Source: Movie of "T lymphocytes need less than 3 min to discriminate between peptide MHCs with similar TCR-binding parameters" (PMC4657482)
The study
The authors drop human Jurkat T cells (CD8-negative, transfected with the 1G4 T-cell receptor) onto glass coated with one of five peptide-MHC (pMHC) ligands of that receptor, at several densities, and follow the earliest cell-surface interaction at 37°C.

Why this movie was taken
It is cited as a representative recording of one cell sedimenting onto a pMHC-coated surface. Label-free interference reflection microscopy (63x objective, 546 nm light), single greyscale panel, view at the coated glass. Grey level reports the membrane-to-glass gap: within about 100 nm, darker means closer. Light and dark concentric rings are interference fringes, as expected from a roughly spherical object near the glass. One image per second; the printed clock runs from 1 s to 85 s. No scale bar is visible in the two frames seen; original pixels were 125 nm, but the movie may be cropped or rescaled. The pMHC and its density are not stated for this movie.

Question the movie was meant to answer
How does the cell's interference pattern, and so its contact with the coated surface, behave over time?

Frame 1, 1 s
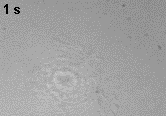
A Jurkat T cell is settling toward glass that carries peptide-MHC, and its underside has come near the surface without yet forming a visible close contact. The cell's 1G4 receptor, known from other work to recognise an NY-ESO-1 peptide on HLA-A2, must bind without help from CD8. A bound TCR-pMHC pair spans only about 15 nm, whereas large surface molecules such as CD45 and CD43 reach farther out and hold membranes apart. In other T-cell studies, microvilli cross this barrier first. Receptor binding then triggers Lck and ZAP-70 signalling, and actin-driven spreading can follow. The experiment asks how quickly the membrane moves from hovering to adhesion, and whether it then spreads.

At 1 s the cell gives faint, roughly concentric fringes around a small, mid-grey centre, as expected of a rounded underside curving away from the glass. Neighbouring fringes of the same shade differ by roughly 200 nm in gap. The centre is only slightly darker than its bright surrounding ring, so no broad area of membrane is tightly apposed. Because the shades repeat with height, one frame cannot fix the absolute gap, and a few microvillar tips could already be touching unseen. The cell is probably still sedimenting or only loosely tethered.

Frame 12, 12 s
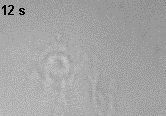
The T cell is still not stably attached: its underside first seems to sink a little, then the whole cell begins to drift or roll sideways. The central patch darkens by 4 s and stays dark through 9 s, flickering from second to second, while the bright ring around it widens by about a quarter. Rings widening around a darkening centre fit a curved membrane dropping by a few tens of nanometres, although grey level alone cannot give the direction. By 12 s the centre has faded to a small, faint mark and the ring has drawn in. The specks blur from about 9 s, so focus drift probably explains much of this fading and a real rise is unproven.

From about 8 s the pattern's centre also shifts by nearly its own width, while specks in the field move far less. A firmly bound patch should stay in place, so any TCR-pMHC bonds are probably too few or too brief to pin the membrane, with the glycocalyx and thermal motion still keeping it off. Streaky fringes beside the cell could be a second cell's underside.

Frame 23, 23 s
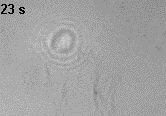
The T cell still drifts over the peptide-MHC, but its underside now appears to be sinking toward the glass. Once focus recovers at 14 s the centre is dark. A small bright spot appears there at 16 s, largely disappears at 17 s, then returns off-centre and spreads from 19 to 23 s. The surrounding dark ring is pushed outward, as expected when a curved membrane descends. Dark to bright means a net drop of about 100 nm over 9 s, with the brief reversal probably a height fluctuation or wobble.

The bright centre means the lowest membrane is not yet in close contact, so the earlier dark patch was probably a higher-order fringe. A dome resting on a bound rim is possible, but a bound rim should not slide, and the whole pattern moves steadily by nearly its own width past stationary specks. Glycocalyx repulsion may be slowing the descent.

The streaks beside the cell stay in place and change contrast with focus, so they are more likely surface features than a second cell.

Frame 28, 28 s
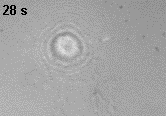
The T cell keeps sinking and its lowest membrane has probably now passed through a brightness maximum, about 100 nm from the glass if this is the fringe nearest the surface. The bright centre rounds up and widens through 26 s, pushing the surrounding dark ring outward by roughly a quarter. A small grey spot then appears in the middle at 27 s and is clearer at 28 s. A new shade emerging at the centre while the rings expand fits a further drop of a few tens of nanometres, though a membrane bump could also make such a spot.

The cell's sideways motion also turns: it stops advancing at about 24 s, then heads back in a new direction, covering about a fifth of its width by 28 s past stationary specks. A steady flow would not reverse it, so swirling convection or rolling is likelier. By 28 s a thin bright streak appears ahead of the cell, where the glass looked bare before. It lies outside the visible fringes but perhaps still under the cell body, so it is probably a surface process reaching down, though a drifting fibre is possible. There is still no broad, dark, anchored contact.

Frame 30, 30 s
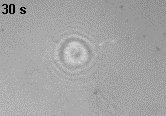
The T cell has its lowest membrane a little nearer the glass, yet still slides freely, so it has not been captured by the peptide-MHC. The grey spot at the middle of its underside grows darker and somewhat wider by 30 s, fitting a further drop of perhaps tens of nanometres, but the surrounding dark ring barely changes in size, so the underside is not spreading.

Meanwhile the whole pattern moves by more than a third of its width in 2 s, against nearly stationary specks, at a similar pace each second. This is much faster than around its turn at 24 s, so nearness to the glass is not braking it. The bright streak stays close to where it appeared while the cell closes on it obliquely. A shortening process should pull the cell straight toward it, so residual convection is the likelier driver.

The spot stays near the centre as the cell travels, which suits the lowest point of a curved membrane. A microvillus should shift off-centre if the cell rolls, though not if it only slides. Any TCR bonds formed here are probably too few or too brief to hold it.

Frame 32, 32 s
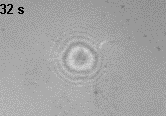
The T cell brings more of its underside close to the peptide-MHC, but is not yet anchored. The small grey spot broadens over both seconds into a patch roughly half as wide again, slightly angular and more evenly dark. The bright band around it thins, and the outer dark ring widens by about a twentieth. This fits a curved membrane sinking by perhaps a few tens of nanometres, and the wider patch now makes a single microvillus less likely. Local flattening may also contribute.

The patch is now slightly darker than the outer ring, as expected of a nearer membrane. However, it is no darker than the centre was at 14 to 15 s, about one fringe higher, so it is probably not yet at the roughly 15 nm gap that TCR-pMHC bonds require. It also moves with the cell rather than staying in place. The slide continues at just under a fifth of the pattern's width in 2 s, about half the preceding rate, which short-lived bonds, drag or weakening flow could each explain. The bright streak now reaches the cell's outer fringes, so it is more likely to be a process of this cell.

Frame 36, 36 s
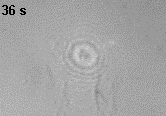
The T cell has stopped gaining ground toward the peptide-MHC and is not yet captured: its underside seems to pause or lift slightly. The central patch stays dark through 33 s, then pales and breaks up by 35 to 36 s. The surrounding dark ring draws in by roughly a tenth, steadily from 33 s. Shrinking rings around a curved membrane fit a rise of perhaps tens of nanometres, or a more rounded underside. The specks blur by 36 s, so focus drift probably explains much of the fading, but the shrinkage begins while they are still sharp, so some of it is probably real.

A growing field of TCR-pMHC bonds should hold or widen the close patch, so this looks more like a hovering membrane fluctuating against its glycocalyx. The slide slows to about an eighth of the pattern's width in 4 s relative to the specks, close to the bright streak. Because this slowing comes without a closer contact, waning flow is at least as plausible as brief tethers.

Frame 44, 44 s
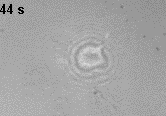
The T cell's underside loses its symmetry where it meets the bright streak first seen at 28 s, giving the first hint that it is interacting with the surface at one site, though it has not formed a broad close contact. The inner bright ring becomes angular by 39 s. A bright spot at the streak's inner end joins it by 41 s, making a corner that interrupts the dark ring at 43 to 44 s, with the membrane beside it drawn inward. A local protrusion or low fold would carry a fringe outward this way, and the neighbouring notch fits slightly raised membrane.

The cell drifts one way until about 40 s, then turns back and toward this corner, while the corner shifts much less. The streak swings outward from the corner by 43 to 44 s. A cell process tethered near the surface could do this. Nothing was visible here before the cell came near, which argues against a particle already lying on the glass, though the cell could have brought debris with it.

The dark ring ends only a few percent wider and the centre stays grey although focus has sharpened, so TCR-driven spreading is not established.

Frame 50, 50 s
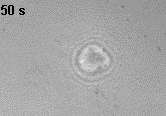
The T cell has almost stopped sliding while its underside sinks or flattens, the best sign so far that it may be starting to settle on the peptide-MHC. The projecting corner withdraws from 45 s and the outline rounds up by 47 s. The central grey patch widens, most clearly from 46 s, and the surrounding dark ring ends about a seventh larger with focus sharp throughout, fitting a drop of roughly 40 nm. Relative to the specks, the pattern shifts by less than a tenth of its width in 6 s.

A small dark spot stands out where the corner was from 45 s, darker than the cell's own fringes, and stays fixed against the specks. No particle lay there before the cell arrived, so a protrusion tip touching down is the likeliest reading. It is only a few tenths of a micrometre wide if pixels are the original 125 nm, close to the microvillus-tip contacts of about 0.4 µm reported for T cells (PMC4361759). The streak beyond it is gone by 46 s.

By 50 s the central patch extends toward a gap in the bright ring, so the membrane is uneven. A few TCR bonds at the spot could be holding the cell, but weaker flow could also explain the halt.

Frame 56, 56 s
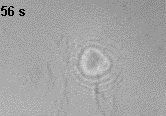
The T cell holds its height near the peptide-MHC but loses its small foothold, so it has not been captured. The dark spot at the old corner fades at 52 s and is not seen again by 56 s. The first fading comes while the specks are still sharp, so the protrusion tip has probably lifted off, although a brighter fringe passing over it could hide it and blur may do so from 54 s. In other work, microvillus-tip contacts last from under a second to a minute or more before spreading (PMC4361759), so a touch of about 7 s that lets go would be ordinary.

The cell meanwhile shifts by about a tenth of its width, away from the lost spot. Release of a tether would allow this, though weak flow is enough.

The main underside changes shape more than height. Until 53 s the central grey patch still runs toward a gap in the bright ring; from 54 s mottled bright bands fill that gap and enclose the patch. The surrounding dark ring keeps its size and becomes rounder, and the grey area is as large at 56 s as at 50 s, so neither a net lift nor spreading is shown.

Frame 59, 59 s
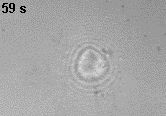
The T cell appears to touch down again at the same small site, while its main underside stays near the peptide-MHC without being captured. A dark spot becomes clear from 57 s just outside the dark ring, at the place where one stood from 45 to 51 s, and by 58 to 59 s a second dark lobe extends from it away from the cell centre. A particle on the glass should have been visible before the cell came and while focus stayed sharp at 52 s, so repeated contact by a protrusion tip or fold is the better explanation. Sharpening focus could help reveal it.

The cell body slides a little less than a tenth of its width away from the spot, which does not follow. A process can stay bound while the body shifts, but it is not yet holding the body still.

The surrounding dark ring widens slightly at 58 s and is back to its earlier size by 59 s, so I see no lasting descent. The central patch pales and breaks into grey and bright mottling at 59 s. A bound membrane should become uniformly dark, so this looks like an uneven underside, perhaps beginning to rise.

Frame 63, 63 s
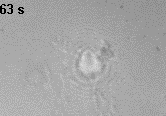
The T cell now builds an off-centre contact at its edge while its main underside lifts. The dark spot at the old corner, small at 59 s, widens into an irregular patch roughly five times larger by 63 s, or from about 0.2 to 1 µm² if pixels are the original 125 nm. It stays fixed against the specks and becomes darker than any of the cell's fringes. That combination fits membrane being drawn into close contact around a touchdown by a protrusion, where each TCR-pMHC bond brings neighbouring receptors within reach, although the bonds themselves are not seen. Most of the growth comes before focus softens at 63 s, and no particle lay here before the cell came, so debris or defocus is now an unlikely cause.

Between 60 and 63 s the grey centre pales and shrinks into a mostly bright patch, while the surrounding dark ring contracts by about a tenth. This partly reverses the sequence seen as the cell sank at 23 to 28 s, fitting a rise of tens of nanometres. The cell body has almost stopped sliding. A cell held at one edge could tilt onto it, lifting the rest, so this retreat does not argue against capture.

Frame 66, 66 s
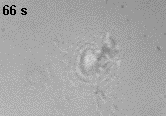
The T cell extends its one-sided contact toward its own centre, through a protrusion or locally lowered membrane, while its main underside keeps lifting or tilts. The dark patch at the old corner gains a dark bridge to the cell's fringes at 64 s and stays nearly fixed against the specks. By 66 s the contact covers nearly twice its area at 63 s and is the darkest part of the pattern. Between it and the cell centre, the regular rings break into irregular dark and bright patches, mainly after 65 s, so the membrane there is no longer a smooth dome. Bright spikes point outward beyond the patch, probably processes held a little above the glass.

Elsewhere, the last grey in the centre fades and the bright area narrows by about a third, while the dark arc on the far side moves inward. The specks sharpen, so focus loss is an unlikely cause. A cell pinned at one edge and rocking onto it would raise its old low point in this way.

The bridge shows that the patch belongs to the cell. TCR-pMHC bonds could be holding such a site, but the patch is small and shade alone cannot prove close contact.

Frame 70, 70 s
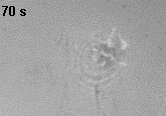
The T cell now enlarges the adhesion that began at its edge, the strongest sign so far that the peptide-MHC is capturing it. The compact dark site extends along its bridge at 67 s, gains another lobe by 68 s, and by 70 s the dark area has nearly doubled. It stays nearly fixed against the specks, unlike the earlier sliding fringes.

The old centre flips from bright to grey at 67 s, pales at 68 s, then loses its identity. Following the shrinking bright area, this fits a continued lift of about 100 nm per second, though one-second sampling could miss fringes. Wide arcs now partly surround the dark patch, so the cell is probably tilting onto it and its lowest point has moved there.

Bright seams between lobes suggest folds or raised membrane where contact is incomplete. TCR-pMHC bonds may be zipping membrane down, with or without actin-driven spreading; grey level cannot separate these.

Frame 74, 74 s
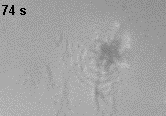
The T cell consolidates its adhesion to the peptide-MHC and enlarges it, with the dark area about doubling in 4 s. A little over half of the new contact fills gaps within the patch already made; the rest extends its margin on several sides by up to about half a micrometre, if pixels are the original 125 nm. The bright seam between the dark lobes narrows from 71 s and is mostly gone by 73 s, leaving one darker, more even patch with ragged edges. Membrane that was held up in folds has probably come down between existing contacts, where each new TCR-pMHC bond brings neighbouring receptors within reach and squeezes longer glycoproteins aside. Actin could also be flattening the folds or pushing the edge.

The patch stays nearly fixed against the surface streaks for all 4 s, supporting capture. Pale areas still flank it, probably membrane rising steeply from the contact.

The specks and the arcs beside the patch blur as the surface streaks strengthen, so defocus could help erase the seam and soften the edge. Blur alone should not deepen the patch, but these streaks also darken with defocus, so its shade is not proof of closer contact.

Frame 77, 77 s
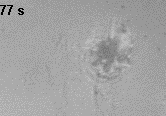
The T cell keeps its adhesion to the peptide-MHC and appears to extend it through several small lobes, so contact is probably now advancing beyond the consolidated patch. The dark core stays almost fixed against the surface streaks and becomes rounder. Grey-dark lobes strengthen on one flank from 75 s and on the opposite lower flank by 77 s, with bright seams still separating parts of them. Ragged growth like this fits separate folds or microvilli touching down, with TCR-pMHC bonds then drawing in the membrane between them; actin could also be pushing the edge outward.

The specks sharpen from 76 s, yet the core stays dark and its old seam does not return. Defocus therefore explains less of the filling-in at 74 s than I feared. Refocusing could, however, exaggerate the new lobes. A dark arc beyond them, clear from 76 s, is probably a fringe under membrane rising from the contact rather than new adhesion. A separate dark spot on the far side lies where the glass was bare before the cell came, so it is probably another protrusion tip, on the side where the bright spikes reach out.

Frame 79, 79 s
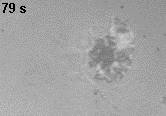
The T cell is now clearly spreading over the peptide-MHC, its adhesion growing by joining separate touchdown sites rather than by pushing out a smooth edge. By 78 s the isolated lobes on one flank have merged with the dark core, and by 79 s that broad, dark patch is perhaps half again as large. Its outer limit there moves little, so membrane is mainly coming down between existing contacts, as expected if TCR-pMHC bonds zip it in; actin could be assisting. The core stays in place.

The opposite flank also fills in, though bright seams still mark raised folds. The lower dark arc breaks into lobes with grey membrane behind it, so my reading of it as only a fringe at 77 s now looks doubtful. A bright region and dark patch persist on one side, where membrane probably still rises from the glass.

The specks sharpen, which may accentuate the lobes but should not fill the gaps.

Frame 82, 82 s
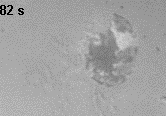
The T cell is now pushing its adhesion outward as well as filling it in, so active spreading over the peptide-MHC is more likely than at 79 s, when I saw mainly gap-filling. The dark core broadens toward the lower lobes, and the bright seams there shrink to small islands by 82 s. The lower margin and the flank lobes also advance past their 79 s limits, and thin spikes appear on one side from 81 s. Specks stay put, so this is growth, not sliding. Spikes and pointed lobes fit actin-driven protrusion after TCR signalling, though TCR-pMHC zippering could still contribute.

The patch beyond the bright area grows into an angular lobe, probably a second contact. Between it and the core, the bright area sharpens into a straight-edged wedge, as if membrane were stretched over a gap.

Spreading is uneven: a bright pocket opens in one formerly dark shoulder at 81 to 82 s, probably membrane peeling off locally or ruffling.

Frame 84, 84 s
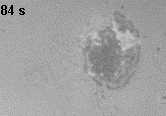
The T cell spreads outward on nearly all sides, and its contact edge is changing from separate lobes to a more continuous, rounded margin, as expected of a thin actin-driven lamellipodium. By 83 s a narrow dark rim forms along the lower and flank margins, and by 84 s it curves around much of the cell, with a paler band between it and the core. The leading edge probably lies close to the glass while membrane behind it is slightly raised, though the rim could be a fringe under a sloping edge. The specks stay put, so the cell is not sliding.

The spikes seen at 82 s now merge into part of this margin, so they were probably early protrusions. The core also widens downward, shrinking the bright islands. The separate lobe extends around the bright wedge toward the opposite flank, nearly enclosing it.

Paler spots open in the core's upper shoulder, so contact there remains uneven. TCR signalling probably drives this spreading, but neither it nor actin is directly shown.

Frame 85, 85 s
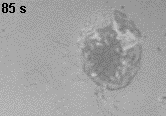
The T cell keeps spreading over the peptide-MHC, while its contact becomes fuller and rounder behind the advancing edge. The thin dark margin moves outward by a few percent of the cell's width on opposite sides, more than the specks shift, so this is growth rather than sliding. Behind it, flank lobes join the core and pale gaps shrink to small islands, including a pocket now closed off near the lower edge. Actin probably pushes the margin forward while TCR-pMHC bonds draw down the membrane behind.

The bright wedge turns greyer inside, leaving bright borders, as the separate lobe grows into it. Its raised membrane is probably changing height, most simply by descending, but it has not sealed.

Overall, the cell hovered and drifted, touched at a point near 45 s, lost it, and touched the same place from 57 s. Contact grew there from about 61 s and spread rapidly after 70 s. In later work on this receptor and ligand set, the rate and extent of spreading tracked the ligand but the lag did not (PMC7922487). The lag here therefore need not reflect TCR signalling, and without a control ligand this movie cannot show that the TCR triggered the spreading.

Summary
A Jurkat T cell must bring its membrane within about 15 nm of the surface for its TCR to bind peptide-MHC, while its glycocalyx holds the membrane back. From 1 to about 44 s the cell hovered and drifted: its fringes expanded as it sank (19–32 s), drew in at 33–36 s, and slid past fixed specks, reversing course at about 24 s. A thin bright streak, probably a cell process, appeared ahead of it by 28 s and met its edge by 41 s. A small fixed dark spot formed at that edge from 45 s, faded at 52 s and returned at the same place from 57 s. From 61 to 66 s it grew into a dark contact while the main underside lifted or tilted. The dark area nearly doubled by 70 s, doubled again by 74 s with its seam mostly filled, and then spread by lobes that merged. By 83–85 s a thin rounded margin was advancing around much of the cell. TCR bonds probably drew membrane down and actin probably pushed the edge, but neither was imaged.

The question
The interference pattern passes through two phases. Concentric, at first mobile fringes change size for about a minute (32 and 50 s), reporting a curved membrane near the glass without broad contact. A dark, stationary patch then replaces them, growing from one edge point (61–74 s), and spreads irregularly to a broad contact by 85 s, still enlarging when the movie ends. If pixels are the original 125 nm, the dark contact grows from about 1 µm² at 63 s to about 34 µm² at 85 s, at roughly 2.5 µm² per second after 74 s. A published 1G4 Jurkat cell on one such pMHC reached 2.7 µm² per second (PMC7922487). The movie answers this clearly for the sequence in this cell, but only partly for mechanism and gap. One wavelength cannot fix absolute height, and focus drift affects some frames. With neither the ligand and its density nor a control shown, it cannot establish that TCR binding caused the capture.

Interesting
1. The lasting contact grew from the exact site of the dark spot seen from 45 s, on glass that was bare before the cell came. A microvillus or longer process may have touched, let go and touched again about 10 s before capture. I am confident of the site and that no particle lay there beforehand, less sure that the tip was bound. Dual-wavelength interference with TIRF of labelled membrane would test this, and irrelevant pMHC would test specificity.

2. About a minute passed before rapid growth, some 15 to 25 s of it after the first visible touch. Earlier TIRF work found 30–40 transient microvillus-sized contacts during a lag of about 1 minute (PMC4361759), and later work found that the lag did not depend on ligand density whereas spreading rate did (PMC7922487). The lag may therefore be a mechanical search or a preset cell programme rather than a count of TCR bonds. Calcium imaging, Lck inhibition and latrunculin would separate these.

3. A straight-edged bright wedge persisted between the core and a separate lobe (82–85 s). Membrane may be stretched between two contacts, perhaps trapping large glycoproteins such as CD45. I am moderately sure it is raised, but trapping is a guess. Labelled CD45 and longer imaging would test it.

